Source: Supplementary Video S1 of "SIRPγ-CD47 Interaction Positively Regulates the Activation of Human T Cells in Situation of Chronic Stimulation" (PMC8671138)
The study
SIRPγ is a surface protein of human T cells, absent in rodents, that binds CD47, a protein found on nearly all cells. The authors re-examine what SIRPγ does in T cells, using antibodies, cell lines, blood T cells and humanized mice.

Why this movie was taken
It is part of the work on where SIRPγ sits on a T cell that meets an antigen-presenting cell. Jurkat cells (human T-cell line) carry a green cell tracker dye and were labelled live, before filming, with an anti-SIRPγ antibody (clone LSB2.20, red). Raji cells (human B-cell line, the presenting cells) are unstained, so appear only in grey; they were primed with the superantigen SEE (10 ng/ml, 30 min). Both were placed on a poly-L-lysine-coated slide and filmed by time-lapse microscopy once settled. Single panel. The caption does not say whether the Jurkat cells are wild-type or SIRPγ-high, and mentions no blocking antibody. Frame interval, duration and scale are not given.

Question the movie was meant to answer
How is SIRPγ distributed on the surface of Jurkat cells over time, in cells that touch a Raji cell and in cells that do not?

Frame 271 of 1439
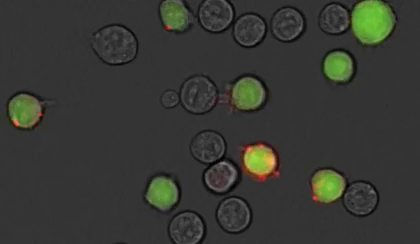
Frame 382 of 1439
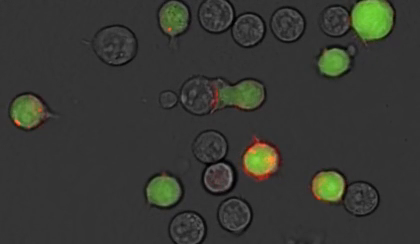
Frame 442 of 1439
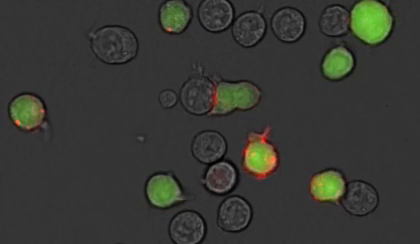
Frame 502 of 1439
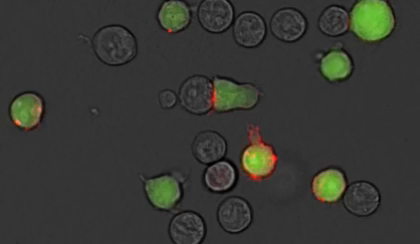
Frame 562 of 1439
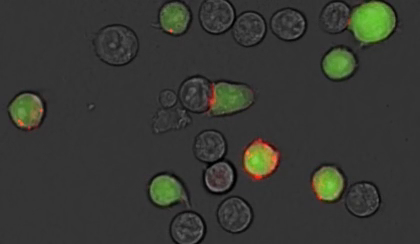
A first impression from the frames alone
SIRPγ rides on the first processes to reach Raji, then most of the contact pool is gathered from the rest of the cell. Seen: SIRPγ lies on the pale protrusion and thin processes (247-288) before a broad contact exists. It forms a short bar at the tip of a narrow neck (329), then a band across the widened interface (370-382) that strengthens to about 616-622. Meanwhile the body and rear keep only faint label. My earlier notes measured about a fourfold rise in the band, but only about a one-third rise in whole-cell signal. Inference: there are two steps, delivery on exploratory membrane, then trapping or directed transport. Loss of signal elsewhere argues against stacked edge-on membrane as the whole explanation. CD47 is a plausible anchor, but LSB2.20 is reported to block CD47 binding, so retention despite this antibody needs explaining: incomplete blockade, an antibody bridge or Fc receptor on the B cell, or a CD47-independent route.

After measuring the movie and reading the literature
SIRPγ label drains into one synapse
In one of the three T cell-B cell pairs in this movie, most of the antibody-tagged SIRPγ visible on the T cell ended up in the contact while the rest of the cell lost its label; the pile-up itself is already in the paper, and the tagging antibody may have helped cause it.

The tests that would name a mechanism (membrane dye, Fab or tagged SIRPγ, Fc block, CD47-null Raji, no superantigen, 3D) cannot be run on this file. What follows is about where label goes, and the strong claim rests on one of three Jurkat-Raji pairs.

That Jurkat cell sends out pale processes, touches a Raji cell through a narrow neck and flattens against it. SIRPγ label appears as a short bar at the neck tip, then as a bright band across the contact. The movie stores about 48 real exposures, so few time points cover this.

The first reader's numbers hold. The band rises about fourfold between frames 328 and 628; the whole-cell signal rises 37% over its pre-contact level. Label elsewhere falls from about 13,400 units to 2,500 and then 600. The band ends with most of the visible label: 61-90% at frame 628 depending on dye offset and hidden signal, against roughly 18% expected from contact area (inference). Since the total also rises, geometry or display adds something.

Several measurements narrow the story. Front, middle and rear empty together, so no travelling order is visible. Before the broad contact, processes carry no more label than the rim, and processes pointing elsewhere are labelled too, so the proposed delivery step is ordinary membrane. A cell without contact also clusters its label, though it keeps the rest, and one control cell loses 30% of signal. A second pair makes a weak contact signal without emptying its far rim; a third keeps label on the far side for most of the movie.

The source paper shows this cell in Figure 4B, describes pseudopods and polarization, and plots synapse against opposite side, where the opposite side is not below controls. It also removes much of the LSB2.20 puzzle: that antibody blocks CD47 binding poorly, and KWAR23 leaves polarization unchanged. With a four-residue tail, SIRPγ is unlikely to use a cytoplasmic motif, unlike CD6, which reaches similar synapses through its tail without its ligand.

The main open rival is the label. LSB2.20 is mouse IgG1, Raji cells express CD32b, antibody carried on T cells can bind CD32 on targets, and no Fc block is mentioned for time-lapse.

Verdict: observation confirmed for this cell, sequence and accumulation already published, emptying an unreported detail in one of three pairs, cause untested.

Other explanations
1. Antibody bridge (about 35% as a major contributor). LSB2.20 is a mouse IgG1; Raji cells express CD32b; an antibody carried on T cells can bind CD32 on targets and cross-link the T-cell receptor. An Fc-binding inhibitor is used for flow cytometry but not mentioned for time-lapse. Against, weakly: pair 3 touches without gathering, though its contact may be loose. Not tested for this antibody.
2. Antibody-driven clustering or capping that happened to face the contact (about 20%). For: a non-contacting cell also clusters and the bright cell has a persistent patch. Against: that cell keeps its remaining label; here the bar appears at the tip as it touches.
3. Display clipping hides thin label (about 50% that the share is overstated, about 8% that it explains everything). Background is exactly zero; adding up to 8 units per pixel still leaves 61-74% in the band.
4. Edge-on or folded membrane as the whole cause (about 10%). For: total rises 37%. Against: rear rim falls about fourfold to fivefold. No membrane dye to settle it.
5. Focus change or bleaching (about 5%). For: one control cell loses 30%. Against: two labelled controls are within 6%, and band and rest move oppositely.
6. Vesicular export: newly made SIRPγ would be unlabelled; internalised and recycled label is not excluded (under 10%).

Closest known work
Nearest opened: PMC8671138 (source): same cell, same accumulation, insensitive to CD47 blockade. Left as new: in one cell, most visible label is in the contact and the body empties as the band fills.
PMC11127300 (opened in part): CD6 reaches Jurkat-Raji SEE synapses without its ligand-binding domain or CD166. Same system and ligand independence; differs in needing a cytosolic tail and in using fixed cells.
PMC8222282 (opened in part): CD45 pre-excluded from microvillus tips, brief microvillus contacts before a stable synapse. Same first-contact idea; different molecule, and no pre-enrichment here.
PMC10875981 and PMC8447616 (opened in part): support the CD32 bridge rival only.
PMC10036606 and PMC5821895 (abstracts only): microvillar first contacts.
No paper giving the share of a T cell's SIRPγ at a synapse was found.

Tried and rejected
Rear-rim-last emptying, which I stated in my first draft: tested by thirds and rejected. 'Nearly all' label in the band: withdrawn. Enriched first processes: rejected. Gathering at any contact: rejected, 1 of 3 pairs. Flat signal in every control: not so, one falls 30% and one dim cell rises 69%. A row-wise front mask split slanted bands and let a neighbour's red process in at frame 478; replaced by a connected bright core (frame 478 dropped from means). A first version of that script crashed. Fixed-threshold share is unfair between bright and dim cells. Searches for CD32 bridging, CD2 or membrane-flow analogues and whole-pool recruitment gave no exact match.

